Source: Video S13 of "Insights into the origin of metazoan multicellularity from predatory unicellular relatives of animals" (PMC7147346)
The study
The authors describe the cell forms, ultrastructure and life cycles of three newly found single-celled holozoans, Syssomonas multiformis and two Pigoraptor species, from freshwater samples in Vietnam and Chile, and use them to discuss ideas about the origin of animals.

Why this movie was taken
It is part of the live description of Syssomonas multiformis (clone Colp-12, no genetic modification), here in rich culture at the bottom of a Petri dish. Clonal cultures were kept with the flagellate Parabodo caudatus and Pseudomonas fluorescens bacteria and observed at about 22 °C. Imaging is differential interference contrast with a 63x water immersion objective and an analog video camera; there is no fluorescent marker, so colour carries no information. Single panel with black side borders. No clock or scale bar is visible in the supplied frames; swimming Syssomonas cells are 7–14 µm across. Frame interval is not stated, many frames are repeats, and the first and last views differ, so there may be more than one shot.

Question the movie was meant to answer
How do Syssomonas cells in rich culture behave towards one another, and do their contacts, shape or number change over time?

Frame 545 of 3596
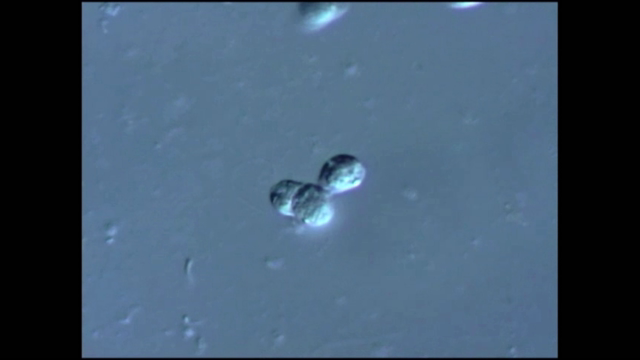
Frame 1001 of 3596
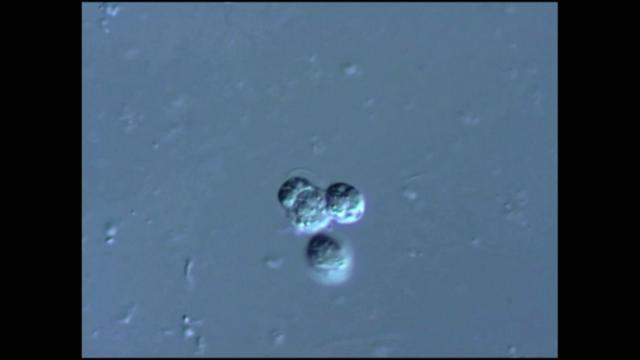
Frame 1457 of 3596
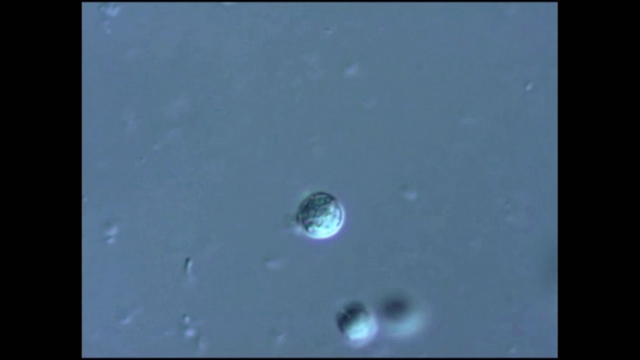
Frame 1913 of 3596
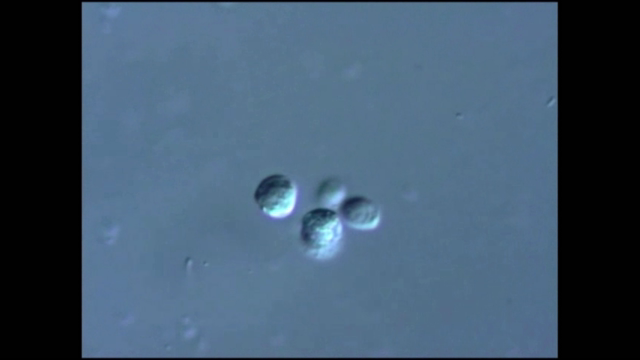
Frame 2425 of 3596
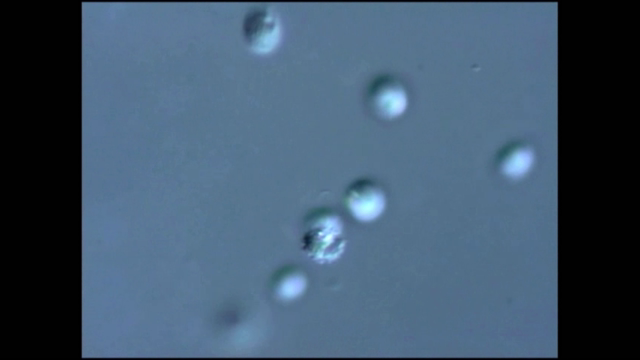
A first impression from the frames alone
A thin outer contour precedes the crescent, so the fused cell may lie inside a lifting envelope or contracting wall rather than budding. Seen: as the pair rounds up (1437), and again at 1457, a fine contour runs along the margin. At 1540 the granular body is ringed by a paler zone. At 1643 a smooth, granule-free crescent opens on one side while the granular body is smaller. Inference: a clear gap between a shrinking granular body and a smooth outer line also fits cytoplasm pulling away from a cyst wall or surface coat, or a coat raised after fusion. Material flowing into a bud is therefore not the only explanation. An envelope made straight after cell fusion would suggest a zygote-like or encystment step. The authors label budding, and a second body does appear later, so both processes could occur in sequence.

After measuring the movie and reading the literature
Clear rim on merged cell: probably not wall
In one pair of Syssomonas cells that appear to merge, a fine outer line and then a clear crescent form, but the crescent's place is later taken by a rough lobe and a second cell, and no empty shell is seen afterwards, so a cyst or zygote wall is unlikely though not ruled out.

The deciding tests (wall stain, membrane dye, z-stack, electron microscopy of the fused cell) cannot be run on this movie, and the one measurable test gave a mixed answer. Everything below concerns one merged body.

Two touching Syssomonas cells round up into one body on the dish floor. The first reader saw a fine outer line, then a clear crescent, and asked whether the product lies in a raised envelope or shrinks inside a wall.

Both features are present. The early rim was detected in 13 of 15 sharper-floor frames and 0 of 10 others before frame 1556, though focus and time are partly confounded. Plain cells can show a paler crescent at low focus. Much of the early rim may thus be the edge, or a clear outer layer, of a round cell. The crescent is more than focus: its band widens from 6.2 to 9.3 px at similar floor sharpness.

Does the content pull in, or the surface move out? From 1483-1525 to 1651-1663 the whole contour grew about 2.0 px and the granular part fell about 0.8. Within 1627-1663 alone the granular part fell about 1.4 px and the whole did not grow. That interval favours the reader, errors are of similar size, and the body was also moving. I therefore withdraw a firm statement that no shrinkage occurs.

Other evidence leans against a wall. The outer line becomes angular and lobed at 1621 and 1669, texture lies inside it at 1711-1729, and a rough lobe occupies that sector by 1783-1909. A second body is apart at 2515-2545, and 0 of 7 later frames of comparable sharpness show a ring, whereas the same filter reveals a thin shell in Video S7. The outer band is as bright as a plain cell edge through 1633, later weaker; the Video S7 shell line is fainter still. A shell in an unsampled plane, or one that dissolved, would be missed.

By-eye diameters fit rough conservation of volume through pair, merged body and later pair. This allows fusion and division, or partners that never mixed.

The authors report merging and budding here, call the cells naked, and draw cysts arising from amoebae. Their electron micrographs show ordinary cells only, including a flagellum twisted round a cell. The rim and lobe are not described. The bleb review offers a resemblance, not a test. The envelope reading is not supported but keeps about 15%; the labelled process, refined by a clear lobe in one cell, remains the best account.

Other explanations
1. Raised coat or wall with cytoplasm pulling back (the reader's idea), about 15%. For: smooth outer line, near-background gap, and the 1.4 px granular drop at 1627-1663 without whole growth. Against: the contour deforms and its sector becomes granular; 0 of 7 late frames show a ring. A coat that dissolves before separation would escape all tests made.

2. DIC edge or low focus. As a main part of the early rim, about 60%: 13/15 versus 0/10 frames by sharpness, and paler crescents on plain cells in hand-picked crops (main 1519, 1099, 2161; MOESM12 357 but not 353; MOESM8 2703; not a rate). As the whole story of the crescent, about 10%: the controls lack the sharp inner line and the band widens at similar sharpness.

3. Partners never mixed; one lay over or within the other and re-emerges, about 20% (overlaps with the best reading). For: two bodies before and after; by-eye diameter cubes about 98,000, 107,000 and 103,500 px^3 (pair, merged, later pair; one plane each). These fit fusion-and-division equally. Against: one round outline at 1399-1471.

4. Flagellum wound round the cell, about 5%. Fig. 3d,e show a flagellum twisted round a cell and an axoneme retracted under the surface, so it could add to the fine early line; a 6-9 px band (about 2 um) is too thick.

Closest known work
PMC7147346 (opened): the nearest, and the source itself. Same: merging, then budding, in this movie. Left as new: only a description of a clear rim and lobe before the second body, and that the by-eye sizes of the two later bodies are near equal (about 36.5 and 38 px) rather than a small daughter, in one event. Its Video S7 (MOESM8, opened) shows two bodies with a thin shell; the authors leave open simple division or end of division in a cyst.
PMC9337749 (opened, passages only): blebs as spherical membrane bulges driven by contraction, with actin-free cytoplasm flowing in. Similar in form only; it concerns motile amoeboid cells, not fusion products, and bleb mechanism is untested here.
PMC8891572 (ciliate cysts; search opening only, a check, not opened).
Six searches returned no paper on an envelope after fusion in Syssomonas or relatives; titles and abstracts only.

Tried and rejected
Single-axis claim that the granular body does not shrink: replaced by five axes, which are mixed. Whole-outline area: halo, focus and neighbours make 47-58 px swings; not used. Thin arc as lifted envelope: rejected, it moves and vanishes. Crescent brightness as a test of cytoplasm: rejected, DIC reports gradients. MOESM6 (amoeba to cyst): viewed, no separate line around a shrinking body evident, focus changes. MOESM9: thumbnails only, cannot judge a wall. MOESM12 control crop 989 missed its cell. In a check, 30 deg values at 1741-1759 and one 90 deg outer value at 1483-1525 (SD 6) are detector jumps or a neighbour; the five-axis means include them (the 1741-1759 whole span is therefore unreliable).

